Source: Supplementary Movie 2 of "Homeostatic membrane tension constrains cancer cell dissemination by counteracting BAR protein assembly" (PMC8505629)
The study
The authors ask whether tension in the plasma membrane, and the attachment of the membrane to the actin cortex beneath it, affects the shape and movement of epithelial and cancer cells. They use optical tweezers, knockdowns, 2D and 3D culture and mouse experiments.

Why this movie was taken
It belongs to the experiments that perturb membrane-to-cortex attachment in MCF10A, a non-tumorigenic human mammary epithelial line, here on 2D glass. Four panels, labelled in the frames: si-Control (non-targeting, top left); si-RHOA (top right), against an upstream regulator of the ERM kinases; si-ERM (bottom left), against the linker proteins ezrin, radixin and moesin together; si-SLK+STK10 (bottom right), against two kinases that activate ERM proteins. Greyscale transmitted light, apparently phase contrast; no fluorescent marker. One frame per 5 min; the printed clock runs from 00:00 to 06:00 (h:min). Played at 10 frames per second. Scale bar 20 µm. The paper says analyses were done 72 h after transfection.

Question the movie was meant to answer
Do cell shape, cell edges and movement on glass differ between control cells and each knockdown, and if so, how?

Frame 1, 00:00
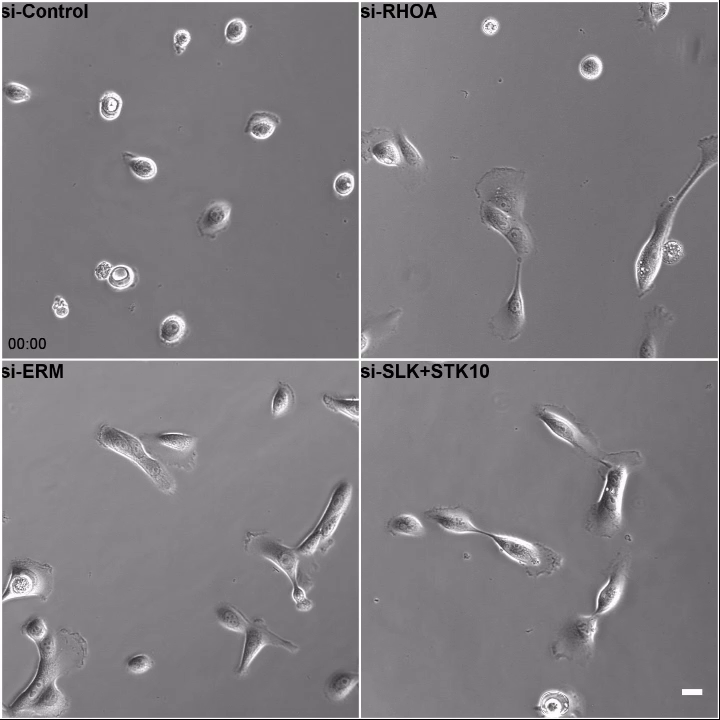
These are MCF10A breast epithelial cells, sparse enough on glass to move mostly as individuals or in small groups. At a cell's edge, growing actin pushes against the plasma membrane. Ezrin, radixin and moesin (ERM) pin that membrane to the cortex beneath, and from other work this raises the force needed to pull the membrane off and can restrain protrusion. RHOA acts through SLK and STK10, which phosphorylate ERM proteins and hold them open. The knockdowns thus hit one pathway at three levels, although RHOA also drives myosin contraction, so its loss is the least specific.

Knockdown came before filming, so these are established states. Control cells are mostly single, compact and phase-bright, meaning thick and weakly spread; only a few extend a short lamella. Many knockdown cells are flatter and elongated, with broad, thin, ragged-edged lamellae. In the SLK+STK10 close-up, spindle-shaped cells carry such lamellae and pairs are joined by narrow strands, which could be stretched contacts, unretracted tails or links left from division. The effect is not uniform: round cells persist in the RHOA and SLK+STK10 panels, and compact ones with si-ERM.

Weaker attachment probably lets protrusions spread, but differences in adhesion or density could contribute. Movement cannot yet be judged.

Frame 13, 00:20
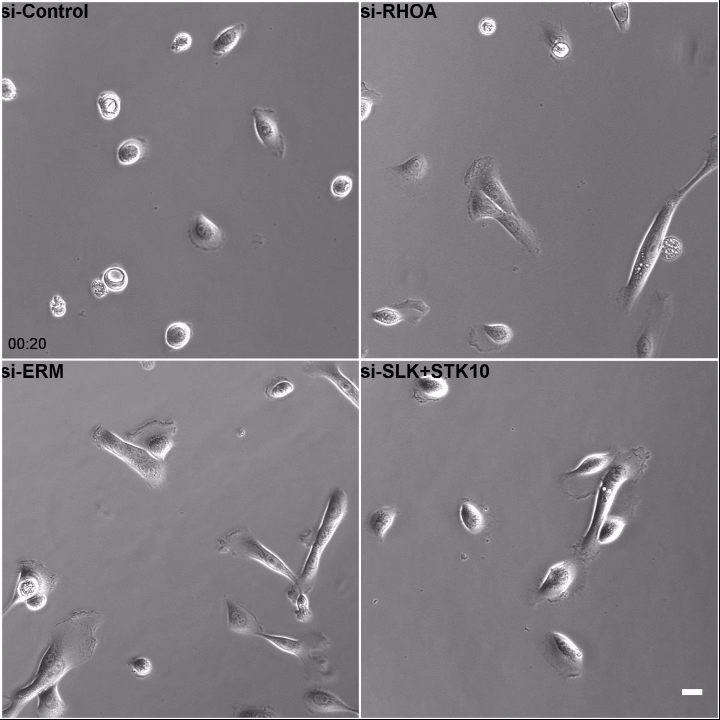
The knockdown cells pull against one another and break apart, so their thin links were carrying tension. With SLK+STK10 depleted, the central pair moves apart, drawing its strand out until it parts between 00:10 and 00:15; both cells then become compact. A second pair separates by 00:05, leaving one cell round and bright before it partly re-flattens beside a long neighbour. This recoil suggests that contractility persists, probably through actomyosin, and that spreading is quickly reversible. It does not settle whether the strands were contacts, tails or division links.

In si-RHOA, the tethered lower cell also comes free by 00:05, thickens and then puts out a small lamella. A spherical cell pinches into two similar lobes by 00:05; one lobe flattens by 00:10 while the other stays round beside it. The cell is therefore probably dividing, although blebbing could look similar and no chromosomes are visible. If so, enough RHOA remains to build a cleavage furrow, which in other animal cells depends on RHOA. With si-ERM, lamellae re-form and change direction.

Controls are not inert: one retracts its tail and two elongate, but most stay compact and move little. Twenty minutes is too short to compare persistence.

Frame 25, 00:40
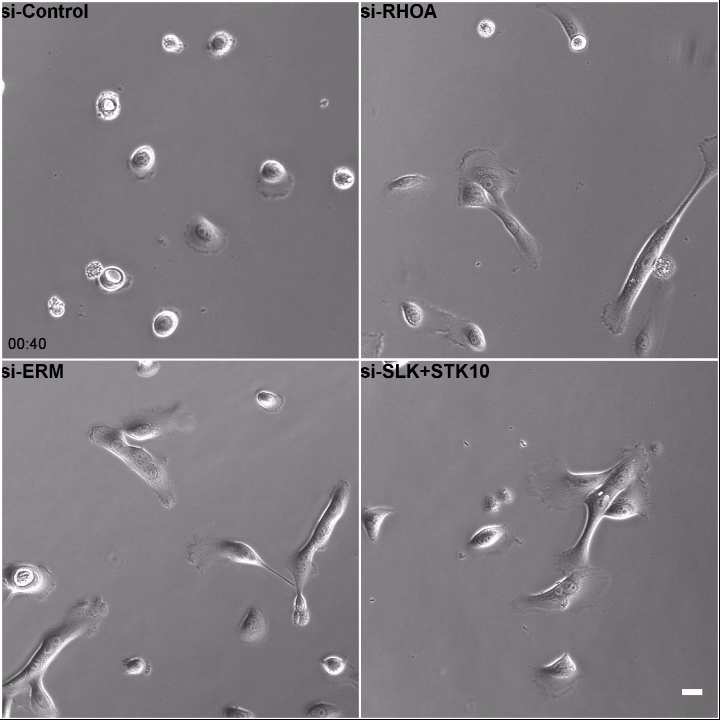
The SLK+STK10-depleted cells that recoiled are spreading again, so their compact shape was a passing phase. The lower cell of the broken pair flattens from round and bright into a thin sheet with a broad skirt by 00:40, while the two cells beside the spindle push out wide lamellae. Re-spreading this quickly suggests that actin-driven protrusion and adhesion are intact, and low membrane-cortex attachment probably makes each advance easier.

The same stretch-and-recoil cycle appears with si-ERM: one pair draws its link into a fine strand that parts between 00:35 and 00:40, leaving both cells compact. A neighbour advances behind a fan-shaped lamella, trailing a thin, still-anchored tail. In si-RHOA, two spreading cells meet through their lamellae, so links can also form by contact.

Controls reverse too: one elongated cell rounds up, and another shortens, then travels behind a small crescent lamella. Controls can therefore migrate; the clearer difference so far is lamella size, not motility itself.

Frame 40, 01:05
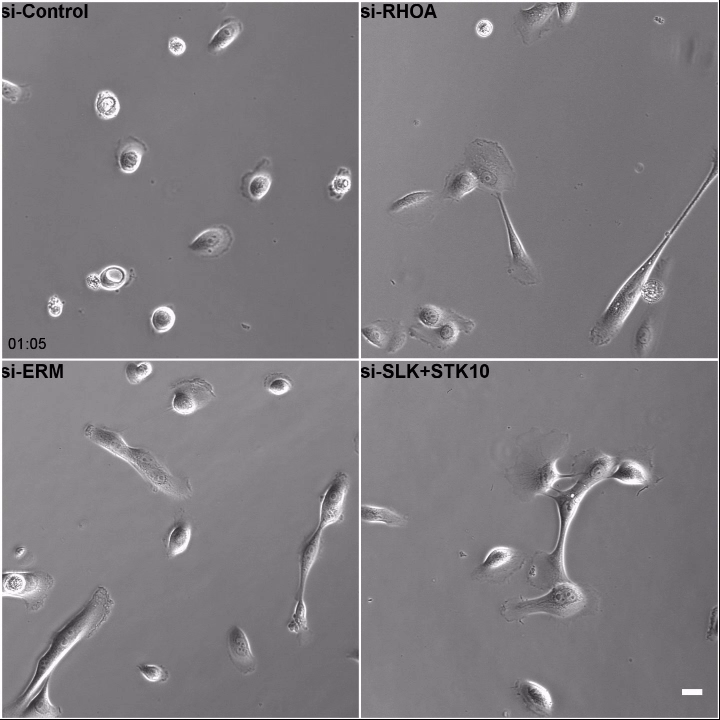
The knockdown cells hold together while protruding in opposite directions, so their contacts are drawn into tethers. In the SLK+STK10-depleted cluster, one cell spreads a broad fan away from its neighbours, gaps open between them, and the spindle cell thins into a taut, concave-sided strut. Its neighbour recoils to a bright, compact shape by 00:55 but is protruding again by 01:05.

In si-RHOA, the lower cell of the trio crawls away, stretching its link into a fine strand. The long cell's body advances while its rear narrows without releasing. In other cells, losing RHOA impairs myosin-driven tail retraction, so this may not be a membrane-attachment effect.

With si-ERM, the anchored tail releases by 00:45; the cell then rounds and loses its fan by 01:00, so fast recoil need not produce sustained migration. Another cell detaches from its neighbour and re-forms a lamella.

Several controls elongate or redirect small lamellae, but remain compact, supporting a difference in protrusion extent rather than protrusive ability.

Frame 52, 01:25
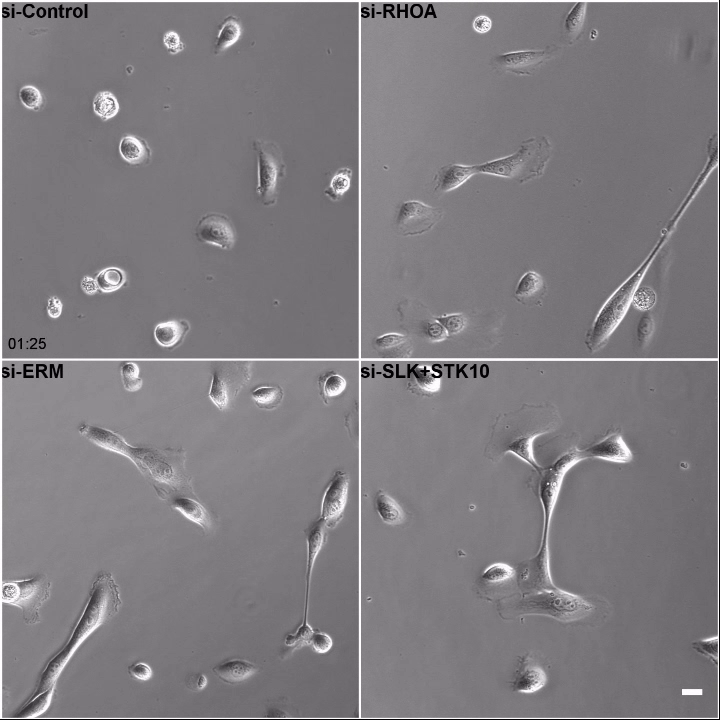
The RHOA-depleted cells can still sever a tether by pulling. The lower cell's strand thins until it parts between 01:20 and 01:25, and the cell then shortens and thickens. Some contractile or elastic tension therefore remains, though residual RHOA or other myosin activators could supply it. The fan-bearing cell turns away from its remaining neighbour, narrowing their link, while the long cell's tail still has not released.

In the SLK+STK10-depleted cluster, the same opposing pull narrows the spindle cell without breaking it. The fan cell keeps a broad lamella and hollows out its rear, whereas the outer cell loses its small lamella by 01:20, so protrusion is regulated cell by cell. With si-ERM, an elongated newcomer touches the end of a stretched chain, then rounds up by 01:25; contact-triggered retraction or tail recoil could explain this.

The earlier emphasis on compact controls needs softening: two now form half-moon shapes with broad lamellae, one spreading from compact within about 15 minutes. The knockdowns probably shift how often and how far cells spread.

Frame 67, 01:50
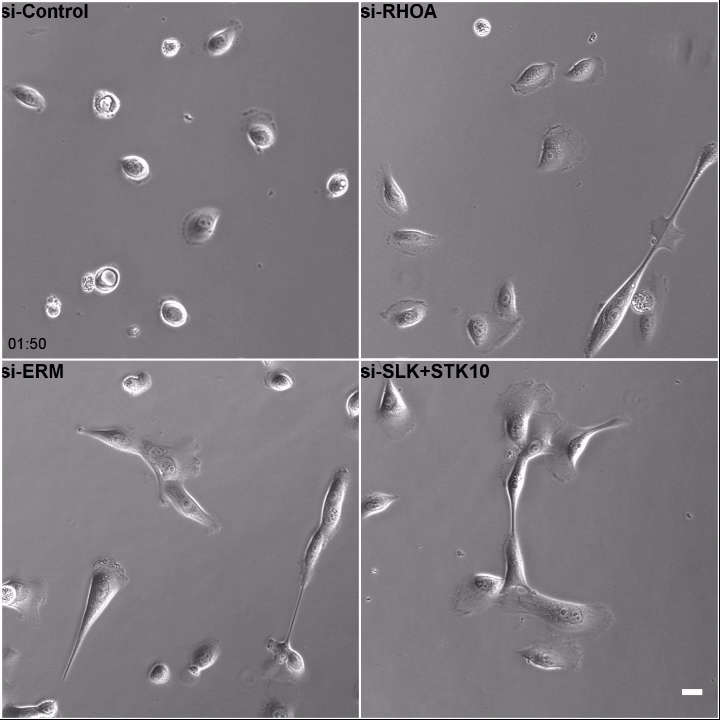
The RHOA-depleted cells separate and repolarise. The fan-bearing cell parts from its neighbour between 01:30 and 01:35; the neighbour recoils to compact, then elongates, while the fan cell becomes a half-moon with a broad lamella. The pair with overlapping lamellae also comes apart by 01:45. The long cell's unreleased process instead sprouts a ragged sheet midway along its shaft, on both sides, from about 01:30. Actin probably pushes out wherever local contractility or membrane attachment is weak, though a cell hidden along the process is possible.

With SLK+STK10 depleted, the outer cell reverses polarity, spreading a lamella back toward the cluster and drawing its former outer end into a tail. A nucleus in a flattened cell at the strut's upper end suggests that the "spindle cell" is part of a chain of cells, not one cell. With si-ERM, the long chain breaks between 01:45 and 01:50, leaving one cell with a tapered, unretracted tail.

Control cells also repolarise: one half-moon shortens behind a ruffled fan, but most stay compact and unlinked.

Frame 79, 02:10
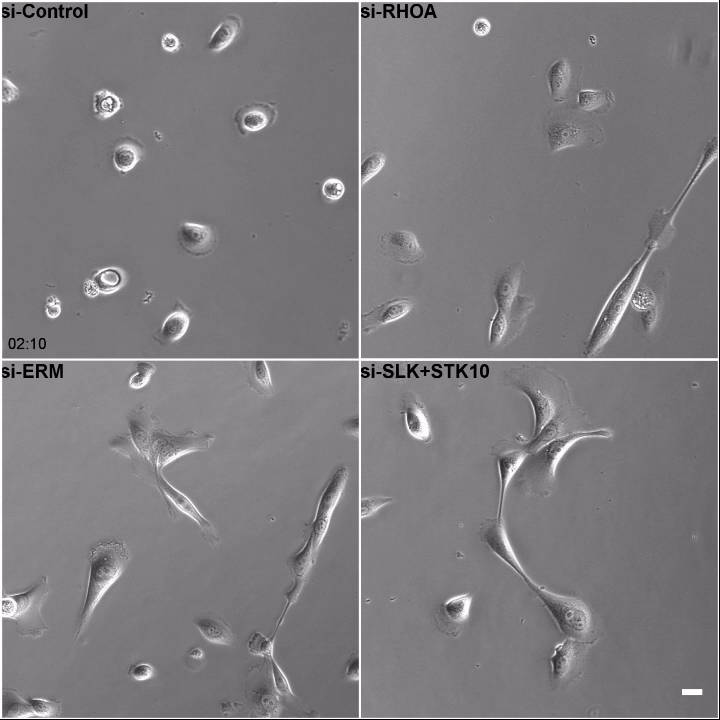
The SLK+STK10-depleted cells release rears and contacts quickly, then rebuild protrusions more slowly. The cell at the base of the chain lets go by 01:55 and recoils into a thick body, yet keeps its lamella on the free side. The chain then pulls into an oblique line as its lower junction narrows to a neck. Its lower half and its outer cell push small lamellae sideways while the chain still bears tension, so pulling does not silence protrusion elsewhere. A separate cell loses its tail by 01:55, rounds up, then protrudes toward its former tail side by 02:10: recoil here resets polarity.

With si-ERM, one cluster member likewise withdraws its long end and then spreads upward, whereas the isolated cell's tail tip is drawn in gradually, by roughly 35 µm; ERM loss thus does not prevent rear retraction. The linked column's lower cell spreads down its strand, which holds.

In si-RHOA, formerly separate cells gather, while the long process stays anchored and its side sheet narrows, still without revealing a clear nucleus. Controls mostly shift small lamellae around compact bodies.

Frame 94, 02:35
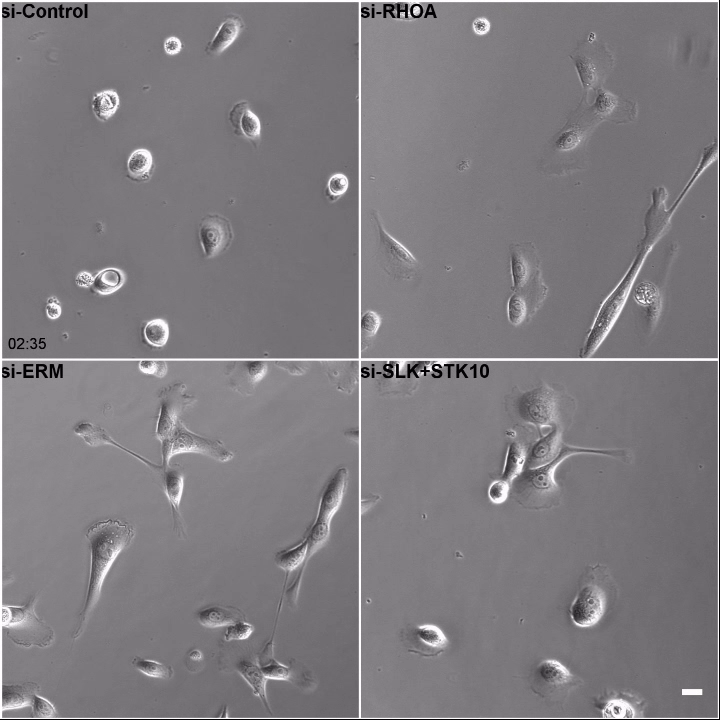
The SLK+STK10-depleted chain finally fails, showing how much tension it carried. Its lower link thins to a strand and parts between 02:20 and 02:25. The swelling at mid-chain, in which no nucleus is visible, collapses from a stretched triangle to a bright, compact knob and by 02:35 is a small sphere drawn toward the cluster as its remaining link shortens. It is probably the far end of the elongated cell above, rather than a separate cell. Stored tension and actomyosin shortening probably drive the recoil, together with loss of its far adhesions. The lower cell briefly becomes a spindle, leaves its other neighbour by 02:35 and spreads a lamella back toward the former chain, while the fan cell spreads rounder.

With si-ERM, the cluster's lower cell reverses its polarity. From about 02:10 it sends a fan-tipped process past its neighbours, which by 02:30 is a fine tether roughly 90 µm long, while its old outer end pulls in by 02:25 and leaves a thin tail. The isolated cell widens its ruffled fan while its tail tip, drawn in earlier, now stays within about 10 µm of one place, so the tail is being stretched.

The RHOA-depleted trio joins through contacts, and the long process holds. Two controls round up; others redirect modest lamellae.

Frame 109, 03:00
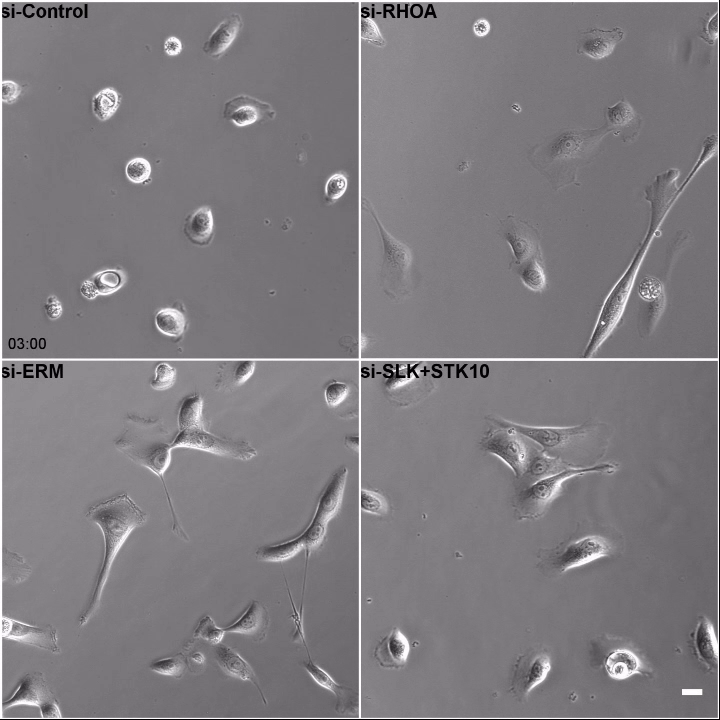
The SLK+STK10-depleted cells rebuild their cluster after the chain failed. The small sphere is absorbed into the elongated cell beside it by 02:45, leaving one broad body with a single visible nucleus and an outward lamella; this supports its being that cell's recoiled end. The fan cell turns side-on and stretches across the cluster, its free edge curving inward under tension. An isolated cell travels about 50 µm while redirecting its lamella, so weak attachment is compatible with migration.

With si-ERM, the cluster's lower cell follows its own process: its body moves toward the fan and spreads a sheet there, leaving a faint remnant beyond it and a long anchored tail behind. The isolated cell's tail tip, nearly fixed since 02:10, slips forward by about 25 µm between 02:55 and 03:00. The column's lower cell swings sideways, trailing thin anchored strands.

The RHOA-depleted trio loses its top cell between 02:55 and 03:00 after its link thins; the long process stays anchored while its side sheet fans out. One control turns and widens its lamella, while another rounds up.

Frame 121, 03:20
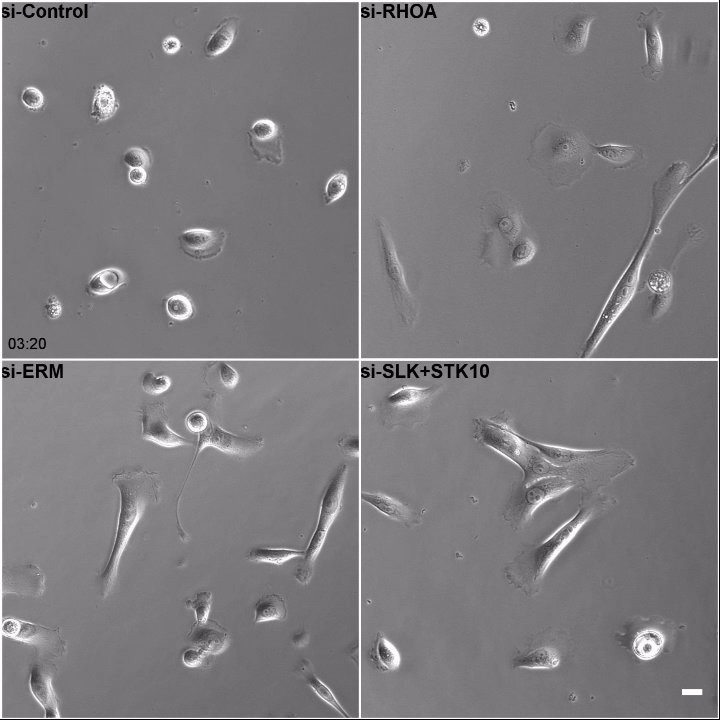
The SLK+STK10-depleted cells give up one protrusion and build others, so weak attachment has not locked them into a stretched form. The cluster's lower cell draws in its long process between 03:00 and 03:10, leaving a broad fold, while the fan cell extends its sheet. The isolated cell starts a second lamella by 03:05 and becomes bipolar by 03:20; opposing protrusions probably stretch it, temporarily hindering directed travel.

The si-ERM isolated cell keeps drawing in its tail tip, by roughly 35 µm, as its fan advances, so that anchor was slow to release rather than permanent. A column link breaks by 03:05. A cluster cell becomes a sphere by 03:10, either entering mitosis or recoiling.

One round control becomes two-lobed by 03:15, then a flatter cell beside a small sphere: probably division, though no chromosomes are resolved. Two other controls spread clear one-sided lamellae. In si-RHOA, one spread cell becomes disc-like as its neighbour thins their link, and another narrows to a spindle; the long process holds.

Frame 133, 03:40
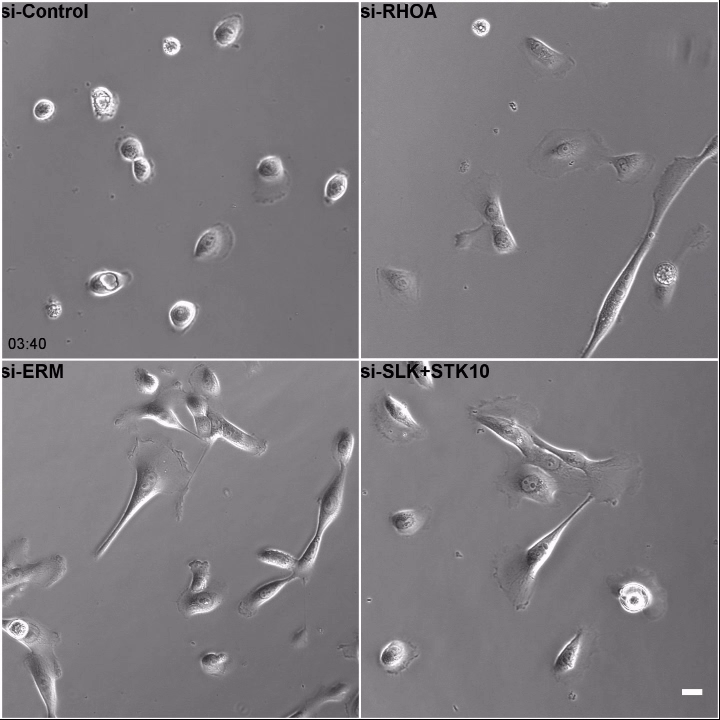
The si-ERM cell that became a sphere was in mitosis: it pinches into two small round cells by 03:25, and the daughters flatten by 03:40, so loss of ERM did not prevent this cell from rounding or cleaving. The long anchored strand below it is not its own retraction fibre: a neighbouring cell left it behind as a tail before the sphere formed, and it now runs from the cluster's shared junction. The control doublet likewise becomes two similar-sized daughters that stay joined, strengthening the case for division there.

The bipolar SLK+STK10-depleted cell resolves its tug-of-war. Its upper lamella meets the fan cell's sheet around 03:25, then collapses to a fine tail while the opposite lamella persists; contact inhibition probably biases that choice, though a pull from the far side could also explain it. The fan cell keeps broadening its sheet.

The isolated si-ERM cell widens its fan as its tail slides forward. A compact si-ERM cell elongates onto the column. In si-RHOA, the spindle cell shortens to a small flat cell by 03:35, showing that RHOA knockdown does not block end retraction; the long process holds. One control travels about 35 µm behind a crescent lamella.

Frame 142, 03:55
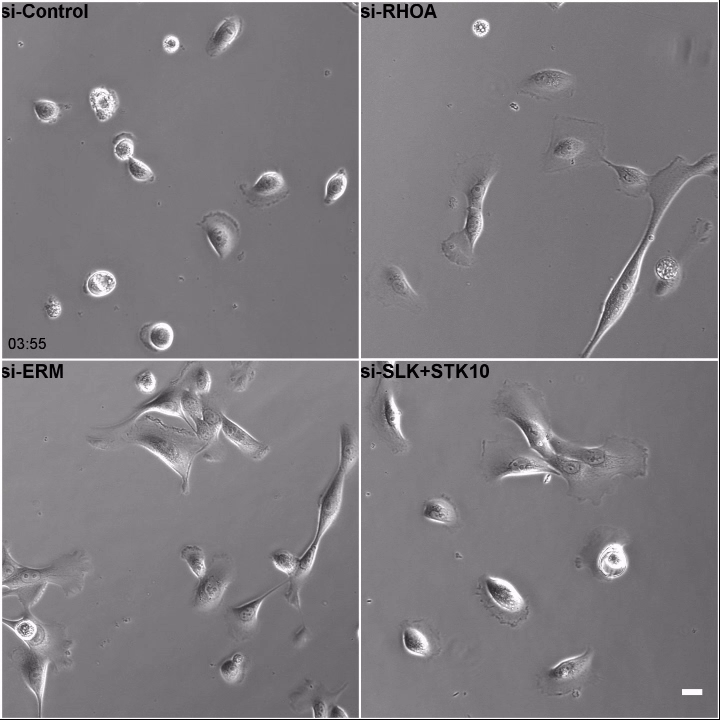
Cells with lowered ERM activity let go of long rears abruptly, and the release reshapes their fronts. The isolated SLK+STK10-depleted cell detaches from the cluster between 03:40 and 03:45, its tail recoiling to a knobby stub within one frame. Its opposite lamella survives that recoil but then shrinks and swings round, leaving a thick body with a narrow ruffled rim by 03:55, so the earlier "winning" front was short-lived. Meanwhile, cluster cells spread sheets outward in several directions.

The isolated si-ERM cell's tail tip, which had been sliding, snaps forward roughly 70 µm in those same five minutes; the cell then packs against the cluster. Stored tension plus actomyosin contraction probably powers both recoils. A cell below the column stretches its link into a fine strand.

In si-RHOA, one cell flattens into a thin, angular sheet, probably pinned at adhesive corners, while its neighbour contacts the long process's side sheet.

Control daughters begin spreading apart while still joined. Another control travels about 30 µm while staying nearly round, so compactness does not mean immobility.

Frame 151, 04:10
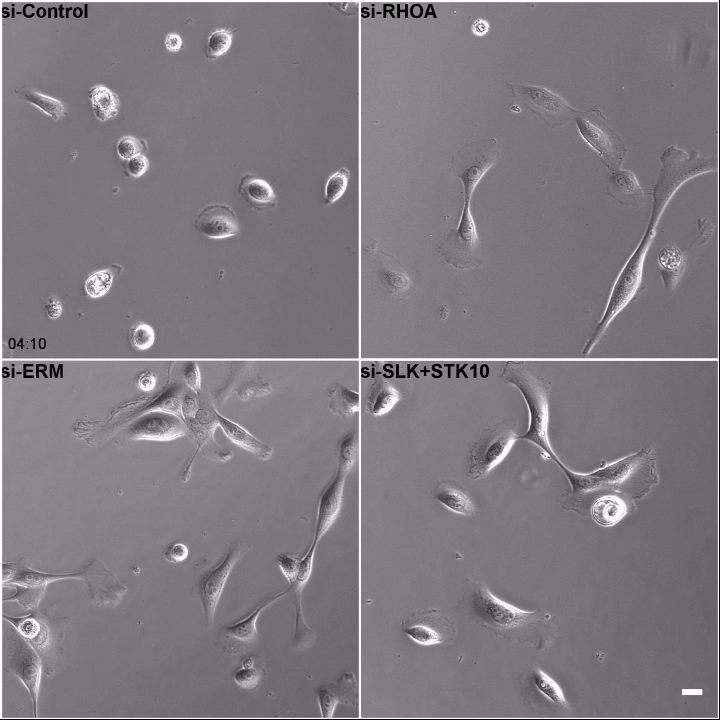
The RHOA-depleted angular sheet could not hold its spread: between 03:55 and 04:00 the cell body draws up into a thick oval, leaving thin membrane mainly on the sides facing its neighbours, which fits a sheet held up by a few adhesive corners. By 04:05 the cell spreads a new broad lamella, meets the cell above and stays joined to the neighbour below. That neighbour instead slips off the long process by 04:10, leaving only fine strands between them. Two other cells draw apart into a dumbbell.

The SLK+STK10-depleted cluster pulls itself open again. A gap appears between its cells by 04:00, one bridging arm has gone by 04:05, and the remaining link tightens into a concave-sided strut. A round, vacuolated cell meanwhile travels about 50 µm to reach the cluster, and the isolated cell flattens from compact to broad with opposing lamellae, showing that its recoil was transient.

With si-ERM, one cell of a pair retracts to a sphere by 04:05 as its partner elongates, and a cluster cell withdraws its lower corner.

The control daughters draw back together, probably contracting on their junction, whereas another control stretches into a spindle.

